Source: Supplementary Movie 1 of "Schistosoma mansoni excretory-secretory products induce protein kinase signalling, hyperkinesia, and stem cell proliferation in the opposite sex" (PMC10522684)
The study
The authors culture adult male and female blood flukes (parasitic flatworms, recovered from infected mice) in separate single-sex groups, swap the culture media containing their excretory-secretory products (ESPs) between the sexes, and test how worms respond.

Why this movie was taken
It gives representative examples from the motility tests, in which gross muscular contractions were counted over 30 s. Live worms were filmed through a stereomicroscope, with no fluorescent marker. Ten wells are shown side by side. Top row: females exposed to male ESPs; bottom row: males exposed to female ESPs (drawings at right show each sex). Columns, left to right: no ESP; ESP; ESP plus 20 µM SB203580 (p38 MAPK inhibitor); ESP plus 20 µM U0126 (MEK/ERK inhibitor); ESP plus 50 µM U0126. Inhibitors were given for 1 h before ESPs. Recordings are 30 s movies taken 3 min after exposure, filmed at 30 frames per second; no clock or scale bar is visible. Background colour differs between wells.

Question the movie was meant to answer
Does medium from the opposite sex affect how worms move, and do the kinase inhibitors make any difference, in each sex?

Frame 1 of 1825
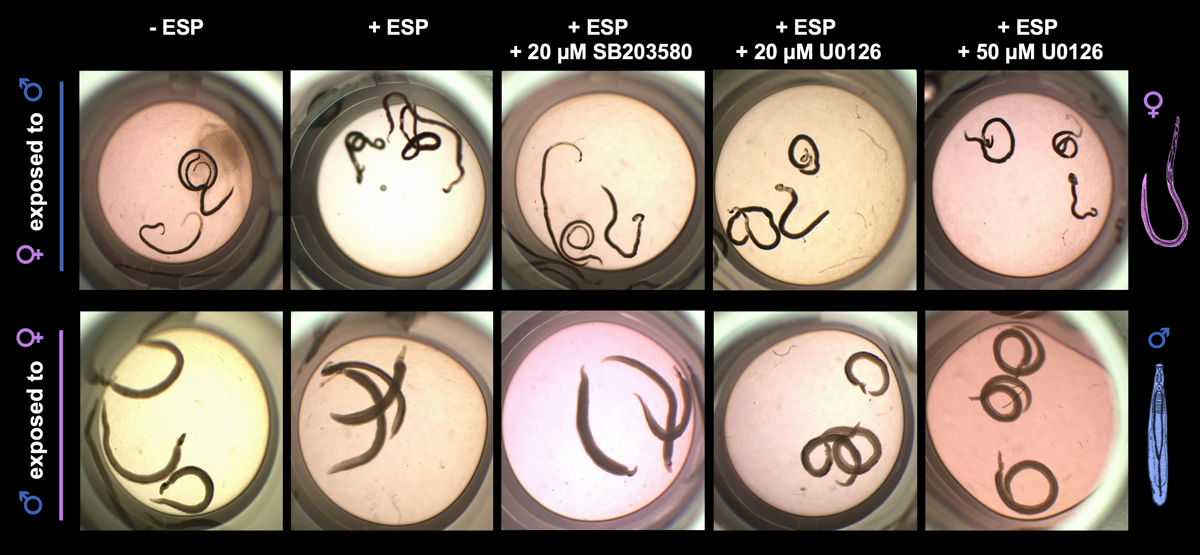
These are adult *Schistosoma mansoni* of one sex per group, separated from the partners they would normally live with in the host's veins. There, the broad, muscular male folds his body into a ventral groove, the gynaecophoric canal, that holds the slender female. Beneath each worm's syncytial tegument, circular, longitudinal and diagonal muscles bend and lengthen the body under nerve control; in other work serotonin excites this movement. The experiment asks whether products secreted by the opposite sex reach this neuromuscular system, and whether p38 or ERK signalling shapes the response. The inhibitors are used only with ESP, so their own effects on movement cannot be separated here.

A single frame captures posture, not contraction rate. The females are thread-like and dark along much of their length, probably from digested blood pigment in the gut. Those without ESP lie coiled or gently curved, whereas ESP-exposed females are kinked and looped near the well edge. Males with ESP, alone or with SB203580, lie mostly extended in shallow arcs, while those given U0126 curl into rings, more closed than the open curves without ESP. Ring posture probably reflects sustained longitudinal muscle tone on one side, but only later frames can show whether these worms are less active.

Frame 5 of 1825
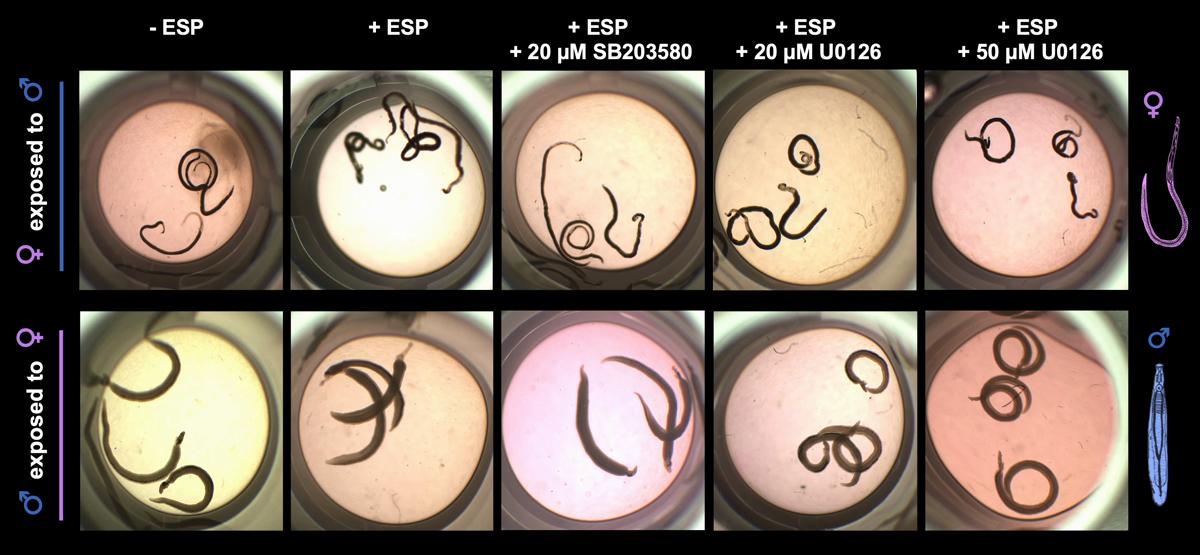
The worms' postures differ a little from the first image, but I can't count this as contraction. Every well changes brightness at the same moment, so the first image is probably a separate still, taken an unknown time from the running clips. Compared with it, the male without ESP at the well edge has flattened his curve, ESP-exposed males have shifted a head and two tails, and one male with 20 µM U0126 has a wider loop even after allowing for a small displacement of his whole well. Males with SB203580 or 50 µM U0126 and most females look almost unchanged.

Whole-body bending in schistosomes generally takes longer than four frames, because contraction must spread through many smooth-muscle-like fibres and the body must move against viscous medium. The still postures are equally compatible with muscle holding steady tone, a pause between contractions or reduced neuromuscular drive, so the treatments can't be separated yet. At 30 frames per second, 1825 frames would exceed the 30 s recordings; playback is probably faster, so frame counts are safer than seconds.

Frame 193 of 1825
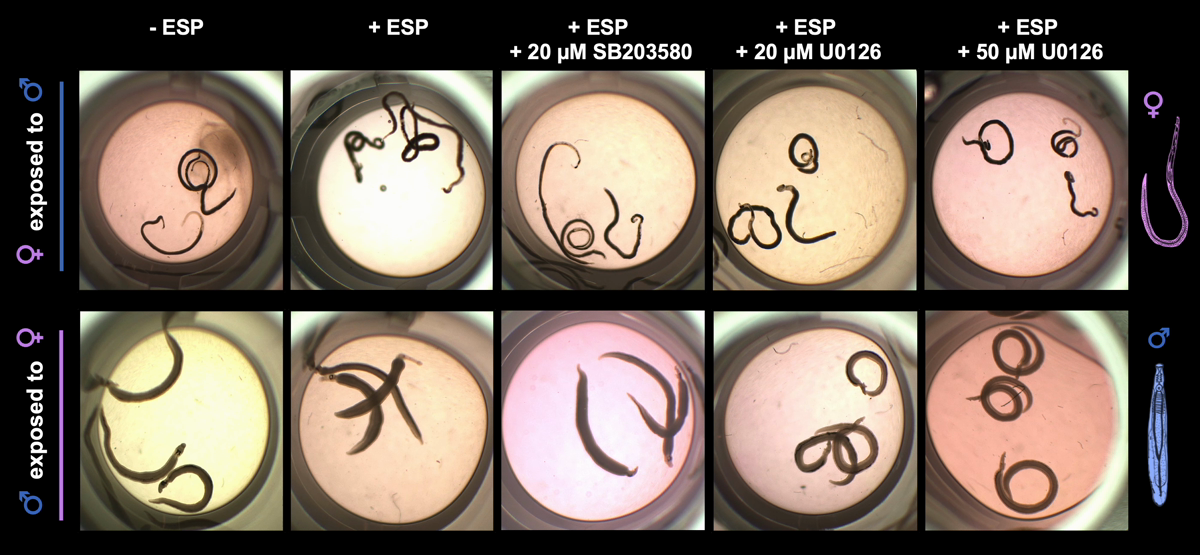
The ESP-exposed males show the clearest gross muscle activity so far. One reaches its head to the well edge while its tail swings outward and the body becomes longer and thinner. Circular muscle is probably squeezing the body while longitudinal muscle relaxes along the curve. A neighbour draws its extended tail inward, consistent with longitudinal shortening. These movements develop gradually over seconds, and the heads also probe, but sucker attachment cannot be confirmed.

Males without ESP are not still: one straightens the end of its body out past the well rim, and another bends its head slightly. With SB203580, one male reshapes its arc, so p38 inhibition hasn't abolished movement. Males given 20 µM U0126 shift their loops slightly, while those at 50 µM stay curled with little change. This fits ERK signalling supporting motility, though direct toxicity could do the same.

Females mostly hold their coils, yet one given 20 µM U0126 opens its S-shaped bend, so this dose doesn't paralyse females. The interval is too short to compare contraction rates.

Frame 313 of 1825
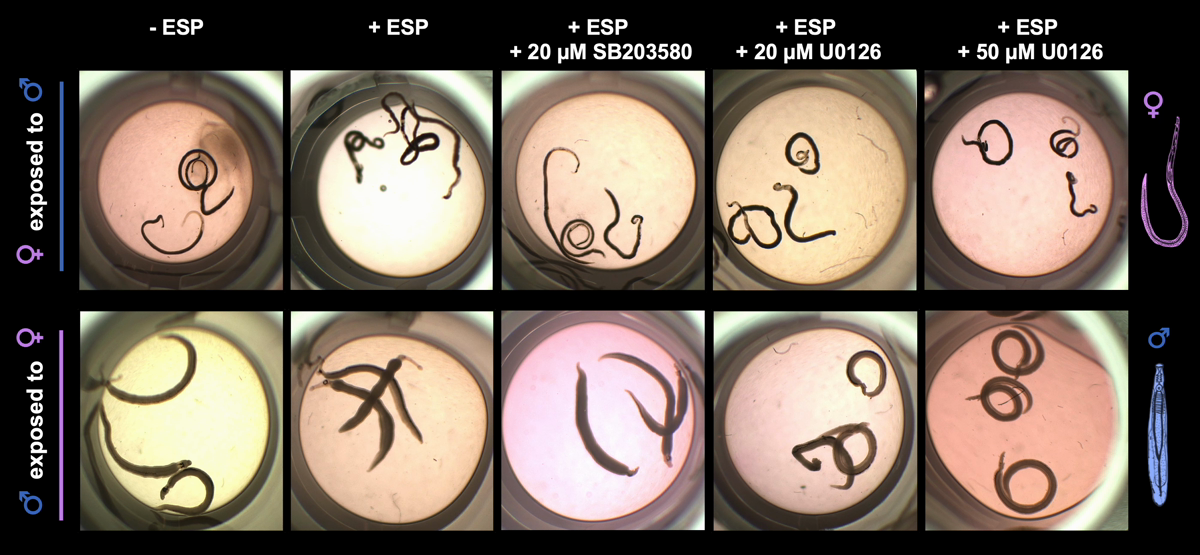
The males without ESP now show clear gross muscle activity, so opposite-sex products aren't needed for movement. One draws the end of its body in from beyond the well rim and curls it over the 120 frames of this interval, probably by shortening longitudinal muscle along the inner side. Another lowers its raised head toward a neighbour. At this stage they reshape their bodies about as much as ESP-exposed males.

ESP-exposed males swing their tails steadily, while one near the well edge extends its thin anterior end, withdraws it and extends it again. Circular and longitudinal muscle probably alternate there, as in exploratory probing.

A male given 20 µM U0126 folds its ring into a sharp hook, so partial ERK-pathway inhibition, if achieved, doesn't block bending, and ring posture alone is a poor sign of inactivity. Males at 50 µM remain curled and those with SB203580 barely change; a pause is still possible.

Females make smaller adjustments, but not equally. Those without ESP are nearly still, whereas with male ESP one flexes and lengthens along the well edge, one with SB203580 bends its curved end inward, and those at 20 µM U0126 reshape their loops.

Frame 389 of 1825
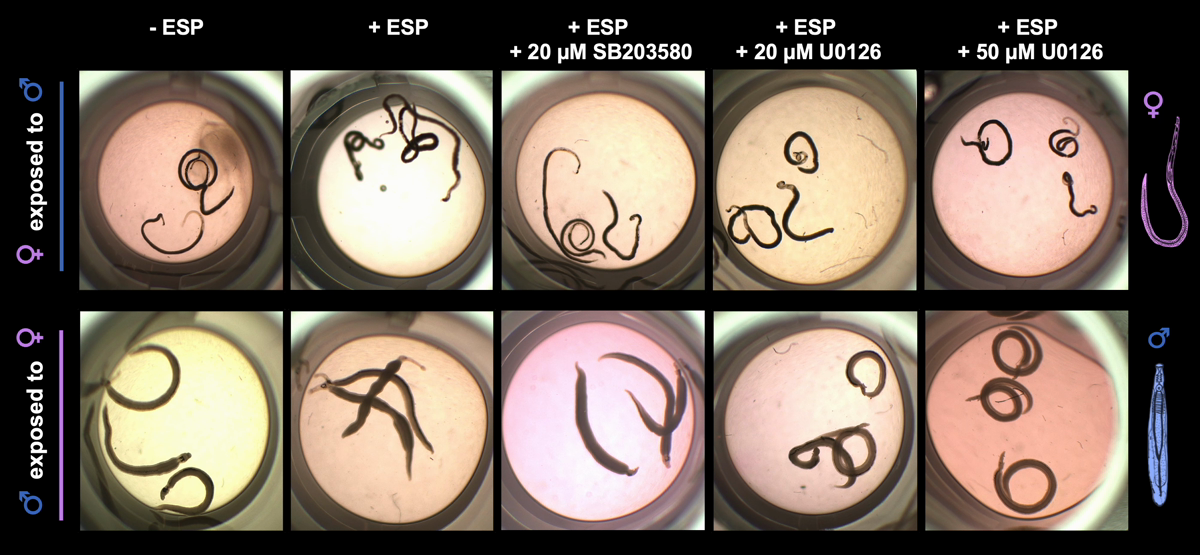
The males without ESP keep generating strong bends unaided. Over about 76 frames, one steadily curls its free end inward until an open arc becomes almost a ring, probably as longitudinal muscle shortens along the inner side. Curling therefore isn't specific to U0126, which further weakens posture as a sign of ERK inhibition.

In ESP-exposed males, one tail straightens and tapers early in the interval, then stays extended. Lengthening with narrowing fits circular muscle squeezing a body of nearly constant volume. Meanwhile two thin anterior ends repeatedly bend and reach past the well rim while the trunks move less, suggesting that head probing is controlled partly separately from trunk bending.

The 20 µM U0126 male folds its hooked end into a tighter loop. Males at 50 µM U0126 and those with SB203580 change little. Yet at 50 µM one female curls an end into a small hook, so this dose doesn't abolish female muscle function. Females with male ESP keep making small bends and those without ESP move less, though neither group makes a whole-body contraction.

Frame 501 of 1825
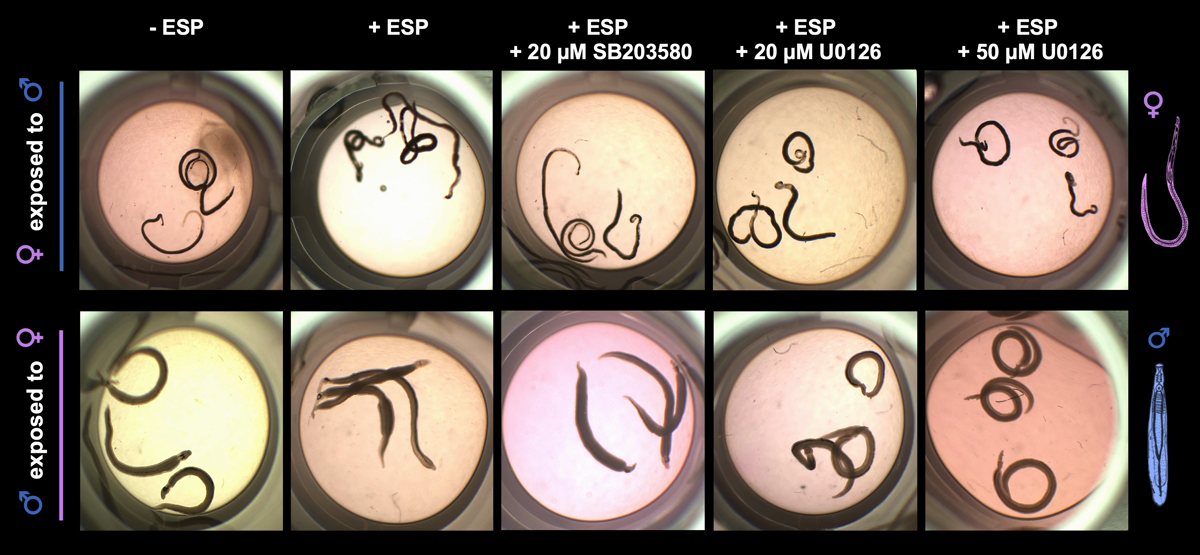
The ESP-exposed males are now the most active worms, and whole trunks are contracting as well as heads. Over about 110 frames, one male sweeps its tail across its neighbours until the bodies lie almost parallel, while another folds its nearly straight trunk into a pronounced arch. Both movements are gradual, as expected if longitudinal muscle shortens progressively along one side. The sweeping male's pale anterior end also shortens, lengthens and shortens again within the same interval, supporting a separate, faster rhythm for head probing.

The male without ESP that was curling finishes closing its ring in roughly the first 24 frames and then holds it, while the others barely move, so bending there comes in bouts. This interval fits female products raising male motor drive, but one bout isn't a contraction count. A 20 µM U0126 male reshapes its loop; SB203580 and 50 µM U0126 males remain nearly still.

Females with ESP alone show only small flexing, still more than the almost motionless females without ESP. One with SB203580 swings its free end upright and those with U0126 also adjust, so neither inhibitor immobilises females.

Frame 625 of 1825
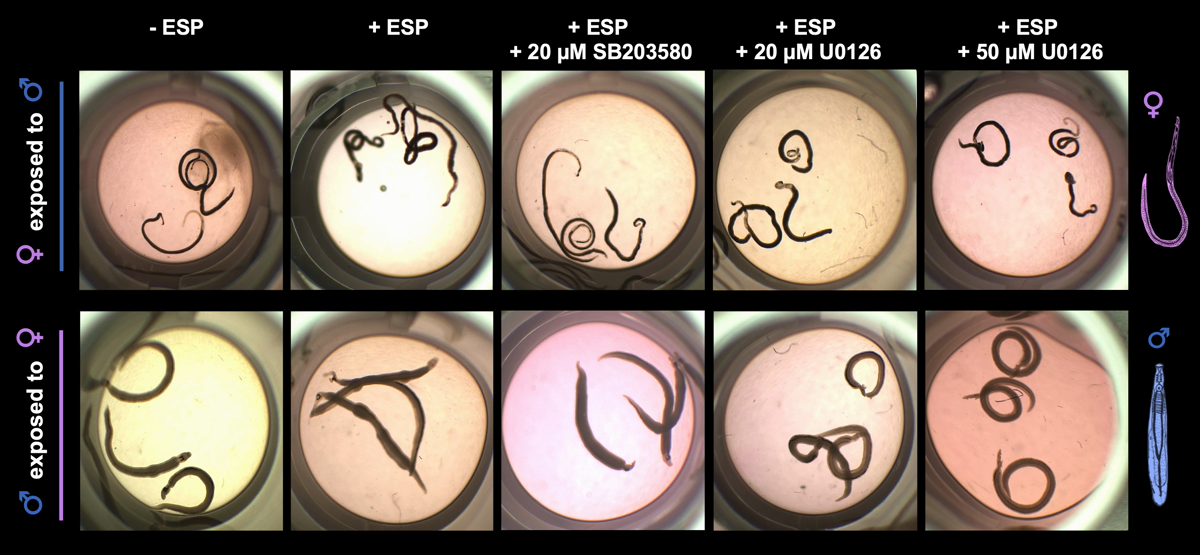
The ESP-exposed males reverse their earlier bends, so their trunk muscle is cycling rather than locked in one posture. Over about 120 frames, the male whose trunk was sharply folded straightens into a long diagonal, while a neighbour draws its tail inward into a deeper bow until the two tails meet. Straightening probably needs the inner longitudinal fibres to relax while circular muscle, or longitudinal muscle on the other side, re-extends the body. Their anterior ends keep bending and reaching at the rim, one lifting outward midway and then lowering.

Males without ESP only widen a curve slightly, so for a second interval the ESP group is clearly more active, in keeping with female products raising motor drive. At 20 µM U0126, a male's tight hook opens into a rounder loop late on, showing that its muscle can also relax. Males with SB203580 or 50 µM U0126 remain nearly still.

Among females, one with SB203580 spreads its narrow bend into a wider U. With ESP alone, the female along the well edge extends its tip and shifts its trunk, whereas females without ESP are almost motionless. Male ESP may therefore raise female movement too, though at much smaller amplitude than in males.

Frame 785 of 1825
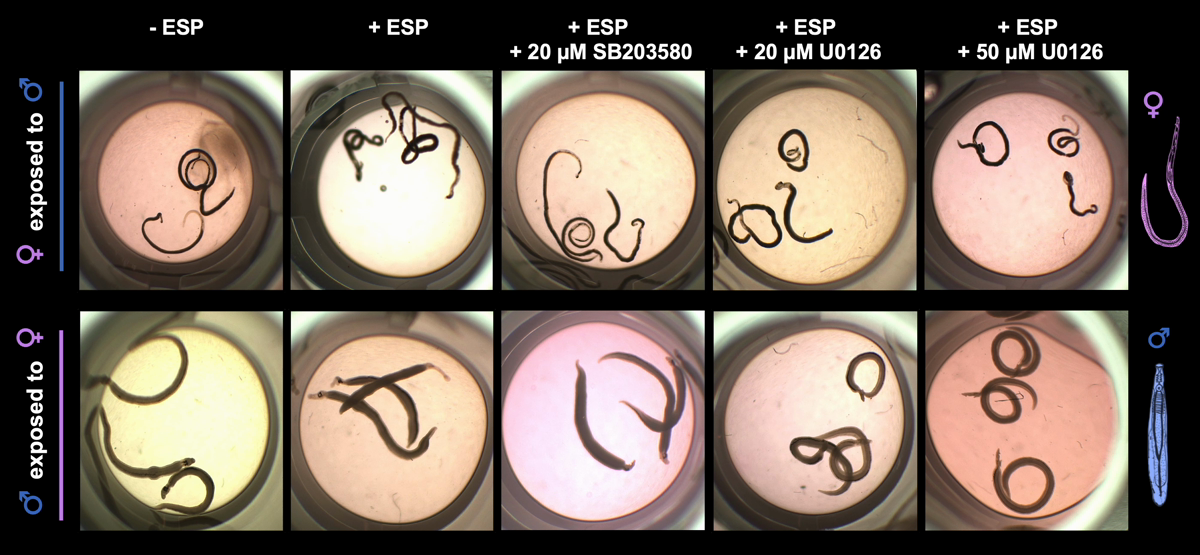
The ESP-exposed males shift from extension to shortening, the opposite phase of their muscle cycle. Over about 160 frames, the male that had straightened into a diagonal bends again near its tail, which swings outward and ends as an upturned hook. Two neighbours draw their tails back toward their trunks and look shorter and thicker, as expected if longitudinal muscle contracts while circular muscle gives way. The two tails that had met separate rather than staying linked, so the meeting was probably chance contact. The heads at the rim go on extending and retracting faster than the trunks bend.

Males without ESP move too: one slowly opens its ring into a broad arc, and another widens its curve. Group differences are therefore in degree, not presence, of movement.

At 20 µM U0126, a male tucks its protruding tail inward. With SB203580, one tail merely reaches outward slightly, and at 50 µM U0126 the males stay coiled with little change. The ESP-only female at the well edge bows her trunk toward the rim, one of the larger movements in that well so far, while females without ESP stay almost motionless.

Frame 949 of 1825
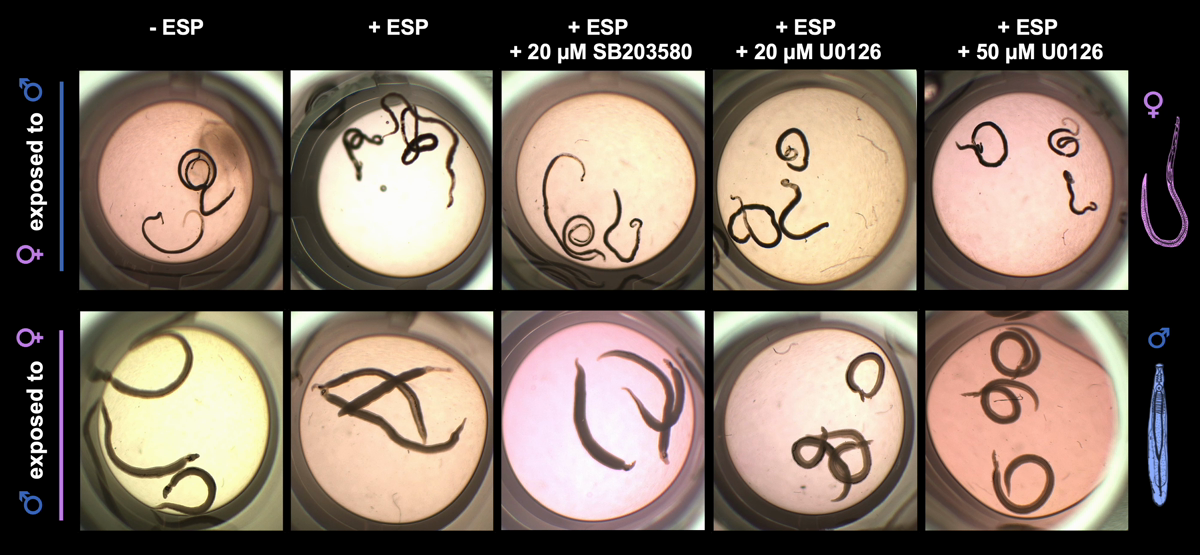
The ESP-exposed males swing back into the lengthening phase, so the shortening of the previous interval has reversed within about 160 frames. The male whose tail was hooked upward gradually straightens that bend as its tail slides outward to the well edge, while the arched male beside it becomes longer and slimmer. Circular muscle is probably squeezing both bodies as longitudinal muscle relaxes. Their anterior ends curl, straighten and recurl at the rim several times during this single slow extension, even touching, though contact alone doesn't show recognition. The third male bends only its pale anterior end, with its trunk almost still, so individuals aren't synchronised.

Males without ESP make only small adjustments. At 20 µM U0126 a male widens its elongated loop, and males with SB203580 change little. At 50 µM U0126 one ring slowly loosens as the male's tail tip comes away from the rest of its body, so longitudinal muscle there can still relax. At 20 µM U0126 a female curls one end and another reshapes its loop. With ESP alone, the female at the well edge brings her trunk back from the rim and extends her tip; females without ESP barely move.

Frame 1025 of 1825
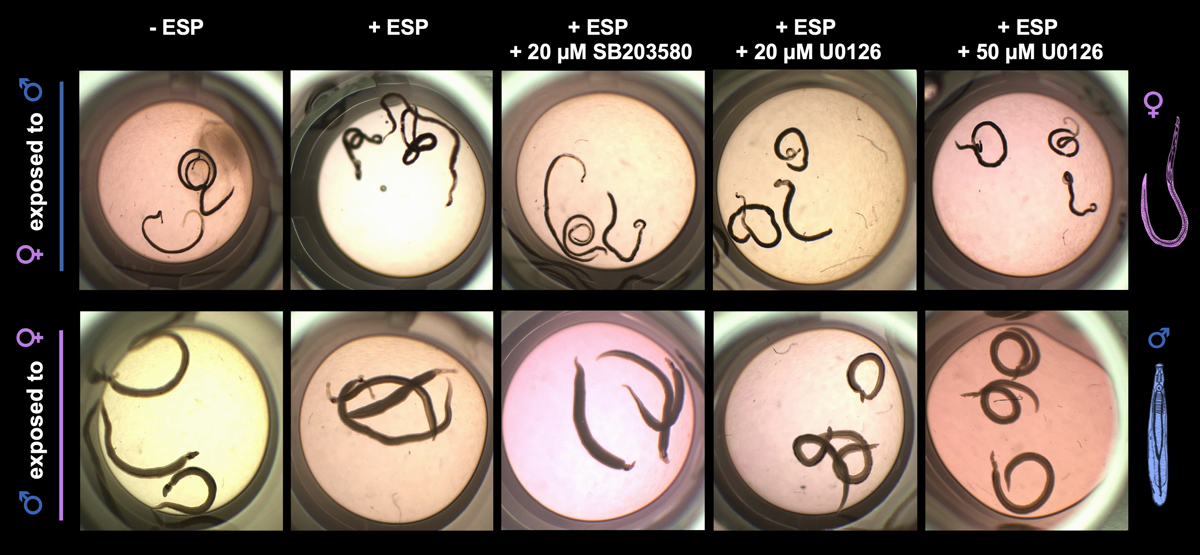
An ESP-exposed male makes the fastest whole-body movement so far, switching abruptly from extension to a strong bend. For about 50 frames its trunk lay stretched out while its head probed at the rim; then, within some 20 frames, the anterior trunk doubles back over the arched neighbour and the rest of the body follows into a nearly closed loop. The bend appears first near the head, and the tail swings inward afterwards. Longitudinal muscle on the inner side probably shortens first anteriorly, perhaps driven from the cerebral ganglia. Trunk bending is therefore not always gradual, as my earlier notes implied.

The arched male shifts less, and the third again retracts and re-extends its pale anterior end while its trunk stays still, so motor drive remains individual.

Males in the other wells change little. At 20 µM U0126 one female opens her bend, confirming preserved motility, whereas at 50 µM the females hold their trunk shapes and shift only their ends. The ESP-only female at the well edge again moves her trunk toward the rim, while females without ESP stay nearly motionless.

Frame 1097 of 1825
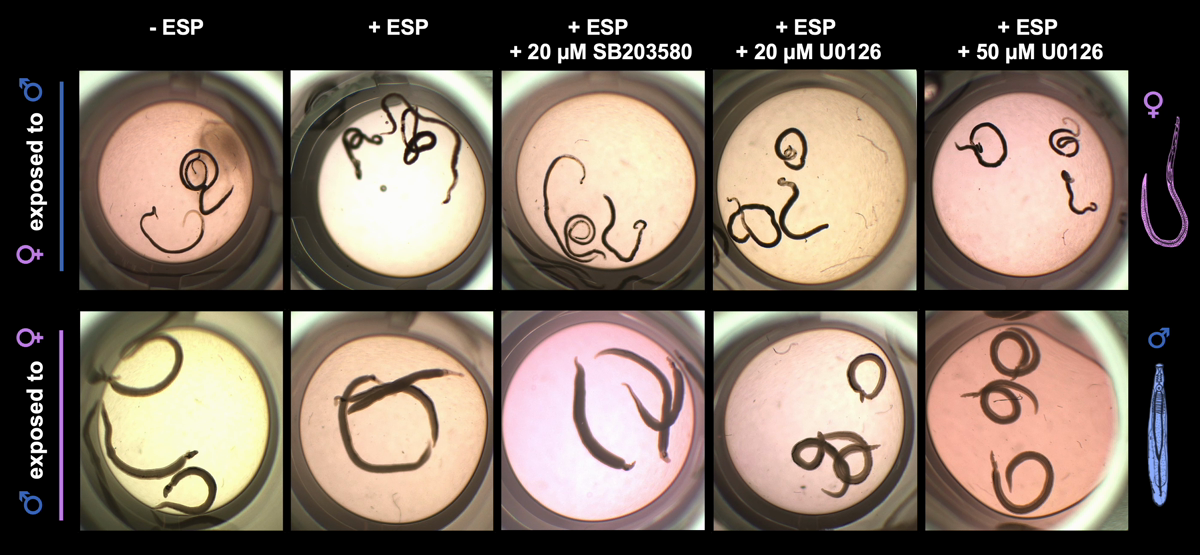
An ESP-exposed male now repeats whole-body contractions, alternating quickly between shortening and extension. The looped male crumples its long curve into a tight fold, opens it, closes it into a small ring and reopens it into a wide loop, two cycles in 72 frames. Most of each closing happens within about four frames, while each opening takes roughly 20 to 30. Longitudinal muscle probably powers the closing, while reopening needs it to relax and circular muscle to re-lengthen the body. The anterior ends remain close together as the free end, probably the tail, sweeps. The arched neighbour folds its tail in only during the first contraction, then re-extends it, so any coupling is loose.

This supports stronger motor drive with female ESP. Elsewhere, one male without ESP begins to tighten its wide arc slowly, and a 20 µM U0126 male tucks its tail in. Among females, one at 20 µM U0126 hooks one end, and those without ESP break a long quiet spell, one narrowing its coil and another kinking its curve. Female movement without ESP is thus also intermittent.

